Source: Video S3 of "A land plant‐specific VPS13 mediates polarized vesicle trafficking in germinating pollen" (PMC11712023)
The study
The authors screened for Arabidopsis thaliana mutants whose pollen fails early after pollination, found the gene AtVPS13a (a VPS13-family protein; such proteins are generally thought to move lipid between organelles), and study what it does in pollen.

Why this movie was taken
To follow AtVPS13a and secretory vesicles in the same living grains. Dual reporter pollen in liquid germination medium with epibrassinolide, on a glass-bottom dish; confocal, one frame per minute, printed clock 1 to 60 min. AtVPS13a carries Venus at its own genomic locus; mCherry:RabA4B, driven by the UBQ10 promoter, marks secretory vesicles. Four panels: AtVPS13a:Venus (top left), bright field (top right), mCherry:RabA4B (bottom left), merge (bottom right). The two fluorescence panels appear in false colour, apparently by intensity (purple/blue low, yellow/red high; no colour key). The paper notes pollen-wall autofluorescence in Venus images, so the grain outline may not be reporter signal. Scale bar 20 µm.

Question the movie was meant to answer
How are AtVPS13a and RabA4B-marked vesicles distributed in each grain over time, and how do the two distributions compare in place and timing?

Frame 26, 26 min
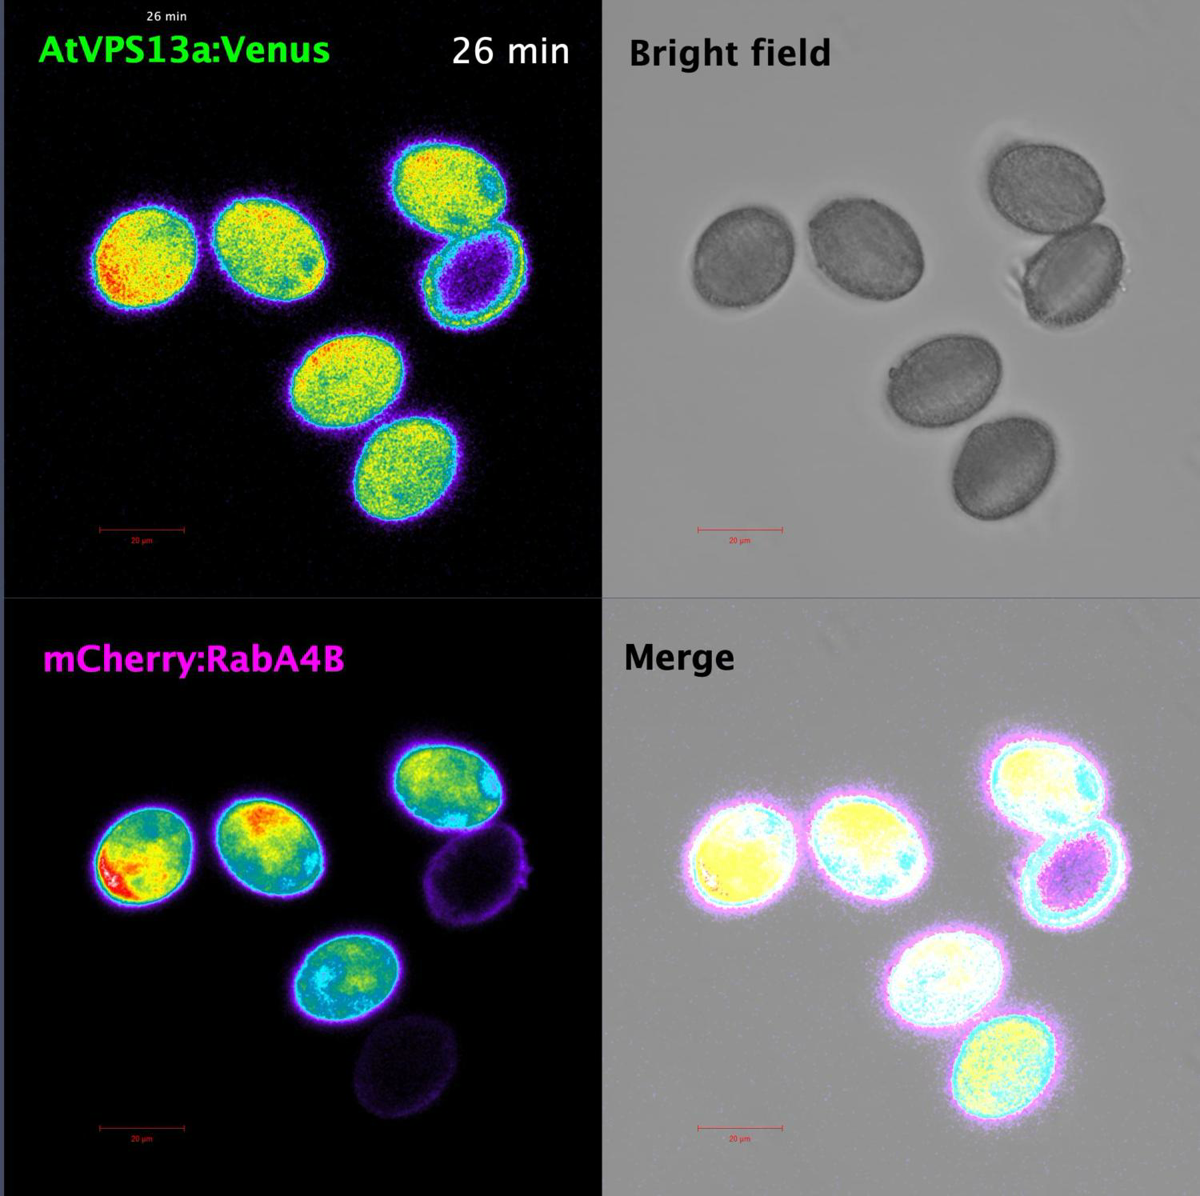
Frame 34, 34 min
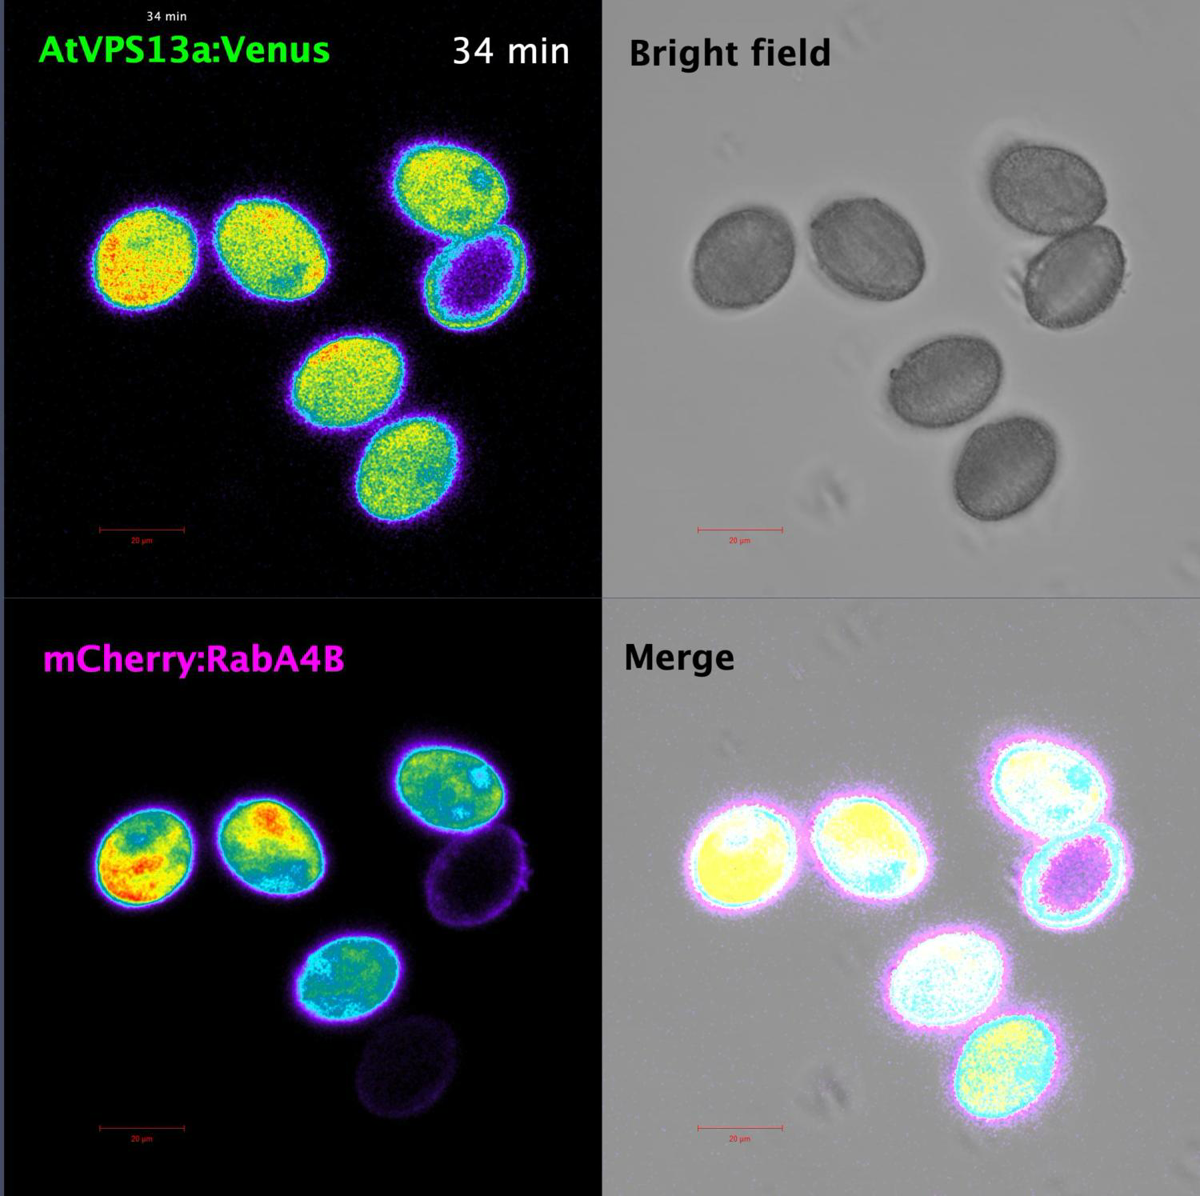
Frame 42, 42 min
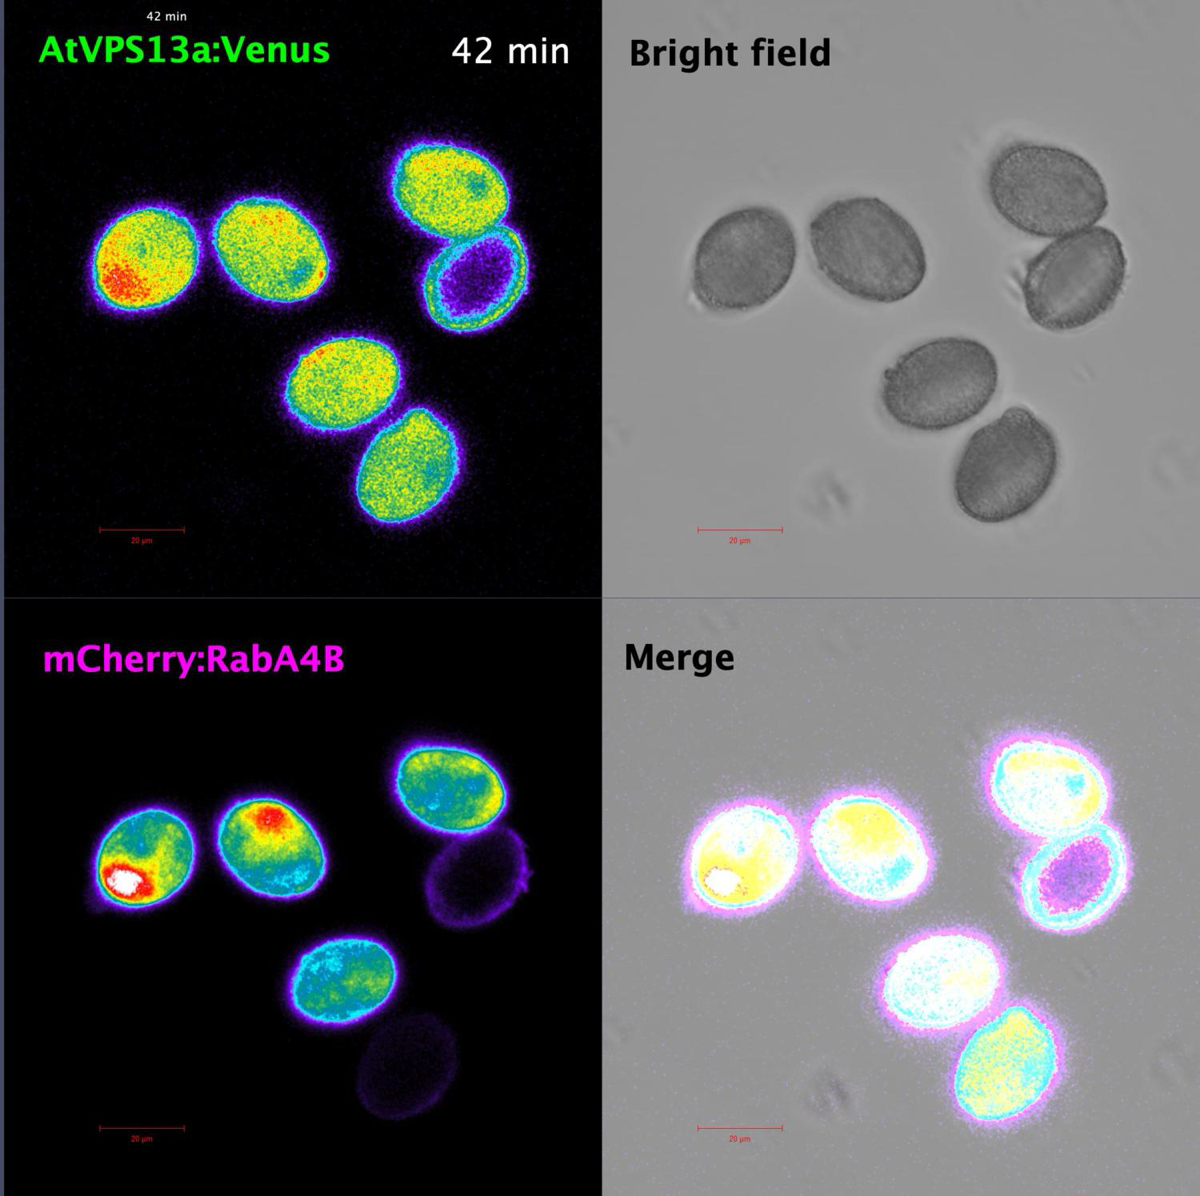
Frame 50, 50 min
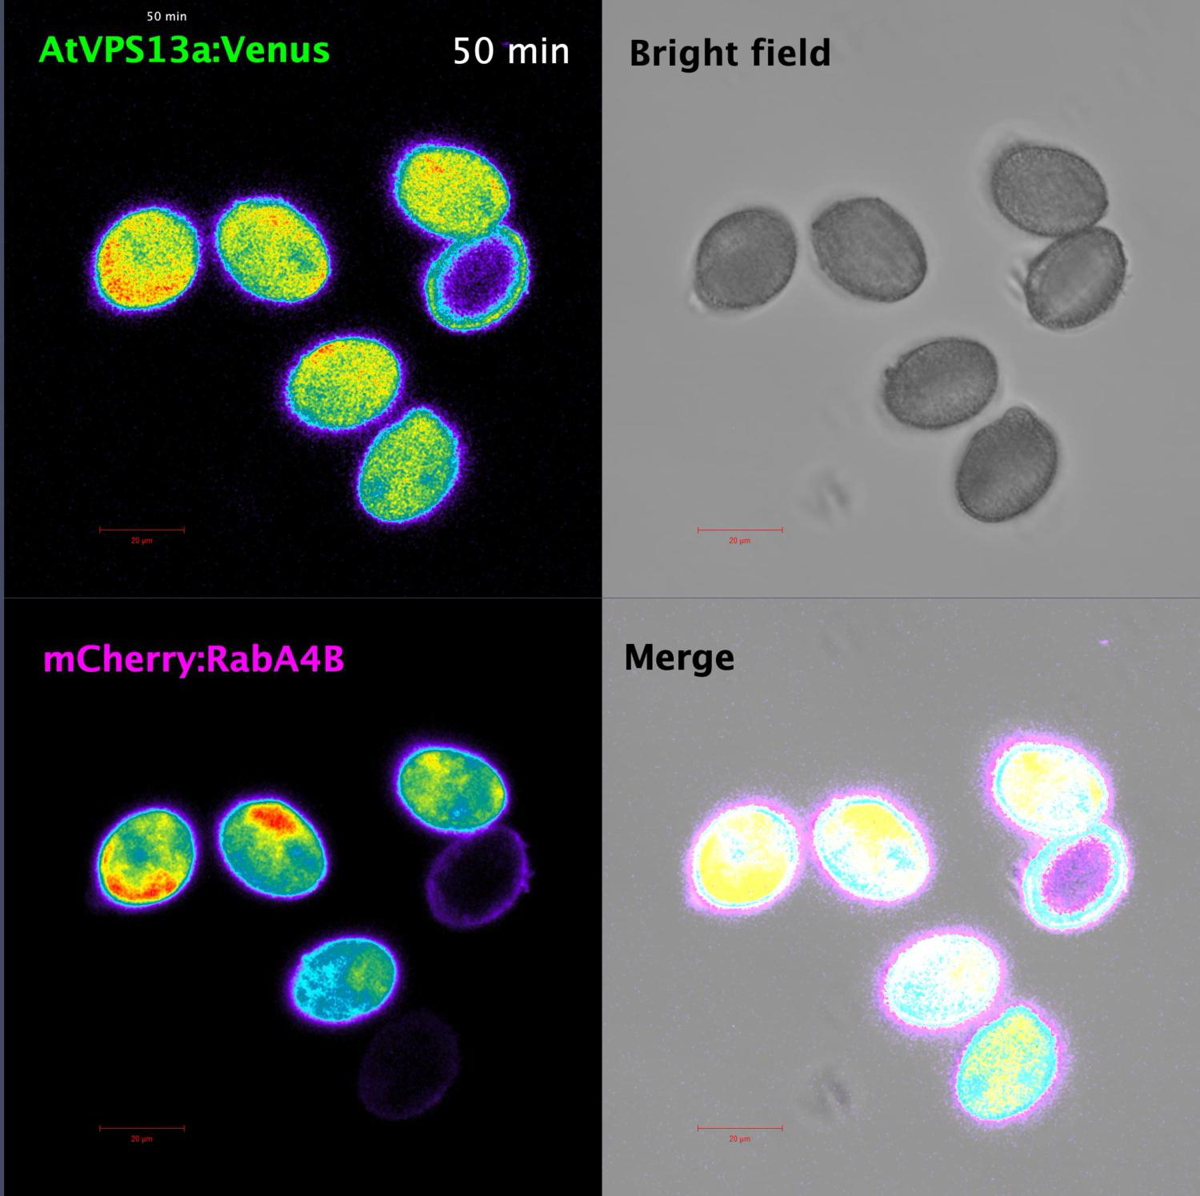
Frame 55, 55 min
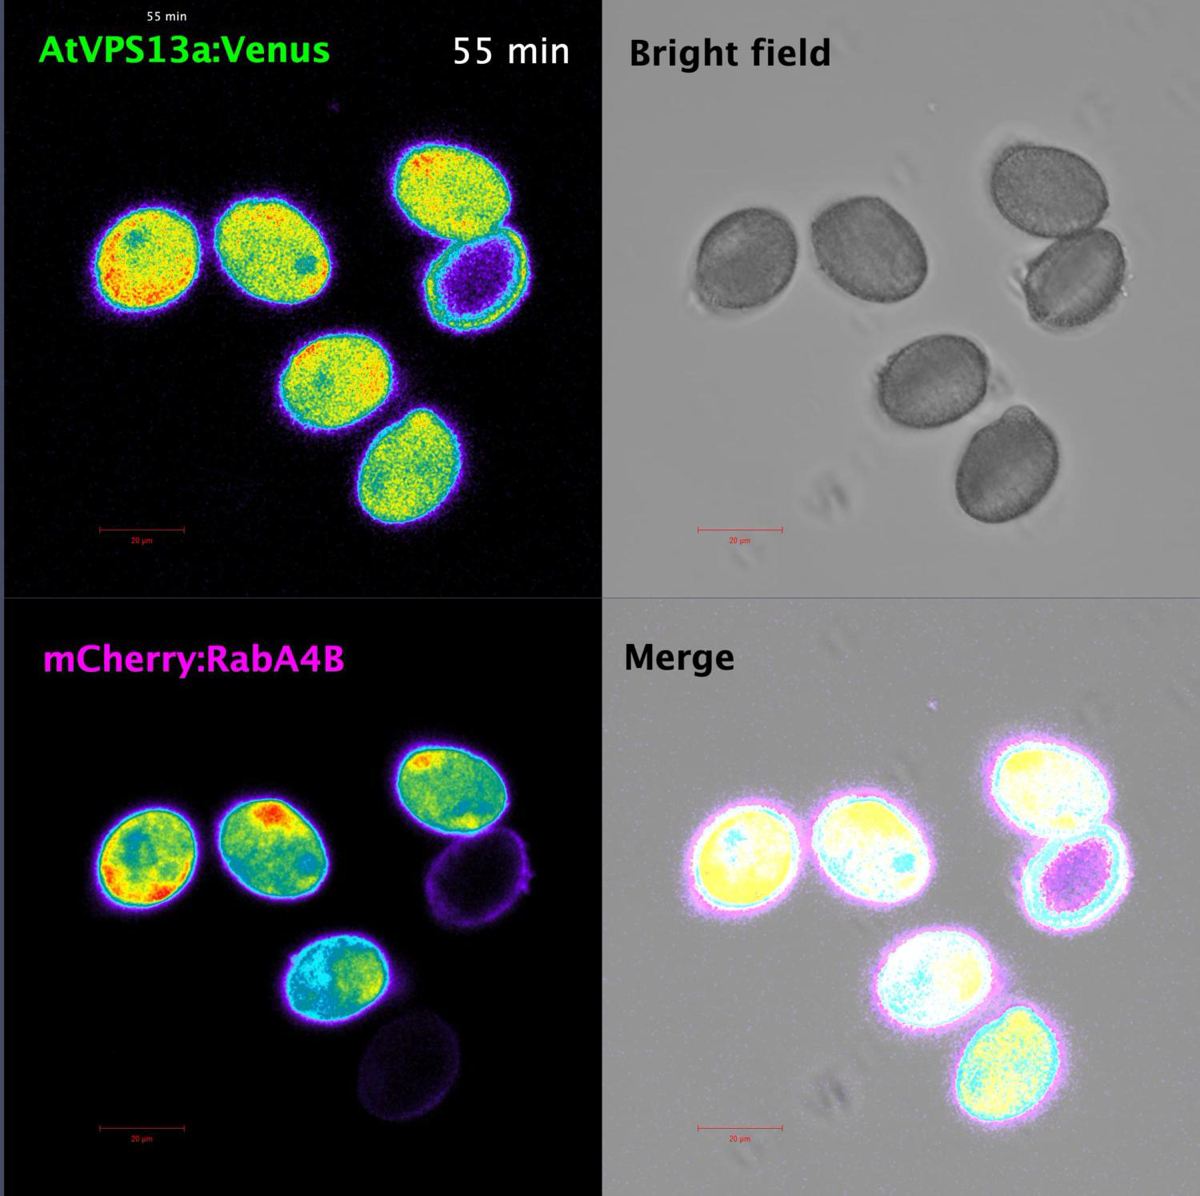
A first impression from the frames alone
A saturated RabA4B mass coincides with an abrupt bump outside the wall, then disperses. Seen: RabA4B condensed at the lower cortex by 37-38 min and saturated by 41-43 min. A small bump appeared outside the adjacent wall at 41 min and persisted without growing, and the mass broke up by 44-46 min. AtVPS13a gathered and spread over the same minutes with lower contrast. Inference: this could be one large secretory discharge or an aborted germination attempt that consumed or released the pool. Discharge would explain both the bump and the loss of the mass. Vesicles leaving the plane remains possible.

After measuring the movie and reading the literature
Pollen pushes out a small bump, without emptying
In one pollen grain a small clear bump appears within a minute on the outside, next to where secretory vesicles have gathered, but that vesicle cluster had already come and gone three times without a bump, so the bump need not explain its disappearance.

What cannot be tested here comes first: there is no wall stain, no z-stack and no exocytosis reporter, so the nature of the bump and the fate of the vesicles out of plane stay open.

A pollen grain about to germinate picks a spot on its edge, gathers secretory vesicles there and pushes out a tube. The first reader saw, in the leftmost grain, a saturated RabA4B mass, a bump outside the wall beside it, and then the mass breaking up, and suggested discharge or an aborted germination.

What was seen is there. Saturated RabA4B rises from nothing at 36 min to its maximum at 43 and is gone at 45. The bump appears between 40 and 41 min and stays to 60 min without a tube; control windows do not change. It sits over the pool at onset. Its faint glow is in both channels, so it is not specific to RabA4B.

The proposed link between bump and loss is weak. The pool kept growing for two frames after the bump, and 3 of its 4 ebbs had no bump. As it fell after 43 min the rest of the section brightened (r = -0.79 over the movie, one grain). Against this, pool and rest both declined after 46 min, and the colours clip. Redistribution is the likelier reading, not a proven one. The paper plots a trace that matches this grain in Fig. S10a, collapse included. A neighbouring grain shows a true leak: both reporters fall inside as material streams from its pole.

The bump itself is the remaining point. In Video S4 one appears between 0:00 and 0:30 at the marked polar site, in the frame of the strongest polar Ca2+ rise. AtVPS13a there dips within 2 min but is back by 4 min, and about 20 min later a reporter-free layer builds up beneath, which the authors describe. But 11 of 12 polar Ca2+ peaks in that grain bring no new bump, and only 2 of 6 judged grains have one: the second grain in S3 keeps a strong pool without it, and the S1 grain germinates without it. So it is neither required for germination nor a regular companion of the cycle.

Vesicle gathering where the wall opens, wall deposition and early bursting are established. I call this a likely stalled or early wall-opening event in two grains, coinciding with one peak of a known rhythm. A fast z-stack of RabA4B, Ca2+ and a pectin or callose stain would decide.

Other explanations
(a) One large secretory discharge that consumes the pool. For: the bump arises over the largest of 4 pools, which is gone 3-5 min later; pool and rest both decline after 46 min. Against: pool grows for two frames after the bump; 3 of 4 ebbs are bump-free; the rest of the section brightens first. About 12% as the main cause of the loss. Secretion in the background is compatible with everything.
(b) Local leak. For: both reporters faintly outside; a neighbouring grain clearly leaks at its RabA4B pole, outside signal 0.015 to 0.099 while RabA4B and Venus inside fall 0.508 to 0.422 and 0.727 to 0.639. Against: no plume and no immediate fall inside the leftmost grain. A tiny sealed leak: about 25%.
(c) Debris landing. For: debris drifts by (43 min). Against: on the pole in both cases, none seen approaching at 40 min, never moves. About 15%.
(d) Lensing of grain light, or wall autofluorescence, as source of the two-channel glow: likely contributes, not separable.
(e) Vesicles leaving the plane: not excluded from one section.

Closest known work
Nearest: PMC11712023 (source, opened in passages and figures): same pool, cycle and collapse; wall build-up at the site in S4, but inside the outer wall and not tied to an external bump. PMC4404733 (Vogler 2015, opened by passages): ARO1-GFP vesicle peaks 3-20 min before germination at the break-through site, interpreted as targeted secretion and wall softening; early burst of short protuberances. PMC5225640 (SEC3A, opened by passages): callose, pectin and cellulose at the germination plaque. PMC12043234 (ROPGEF, opened by passages): Ca2+ fluctuations before germination. Hoedemaekers 2015 (germination plaque) known only through citations. Left as new: only the sudden stationary bump outside the wall at the polar site, in 2 grains; I did not find it in the passages read.

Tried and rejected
Discharge as main cause of the loss: disfavoured, not excluded (3 of 4 ebbs bump-free; rest of grain brightens). Display or acquisition change: control windows flat across 40-41. A first fixed bright-field point was discarded because grain drift dominated it. Section areas of all four grains change together with focus, so no volume claim is made; this shared focus change also limits the in-plane fate measurement. A 'whole-grain' Ca2+ flash in S4, first suspected from a crop, is polar: 0.70 to 0.87 at the pole, 0.39 to 0.47 opposite, neighbours flat. In S4 the AtVPS13a dip after the bump was brief (0.79 to 0.69 by 2 min, back to 0.78 at 4 min), so it is no lasting emptying. Other outer-ring peaks in a check come from neighbours or focus.

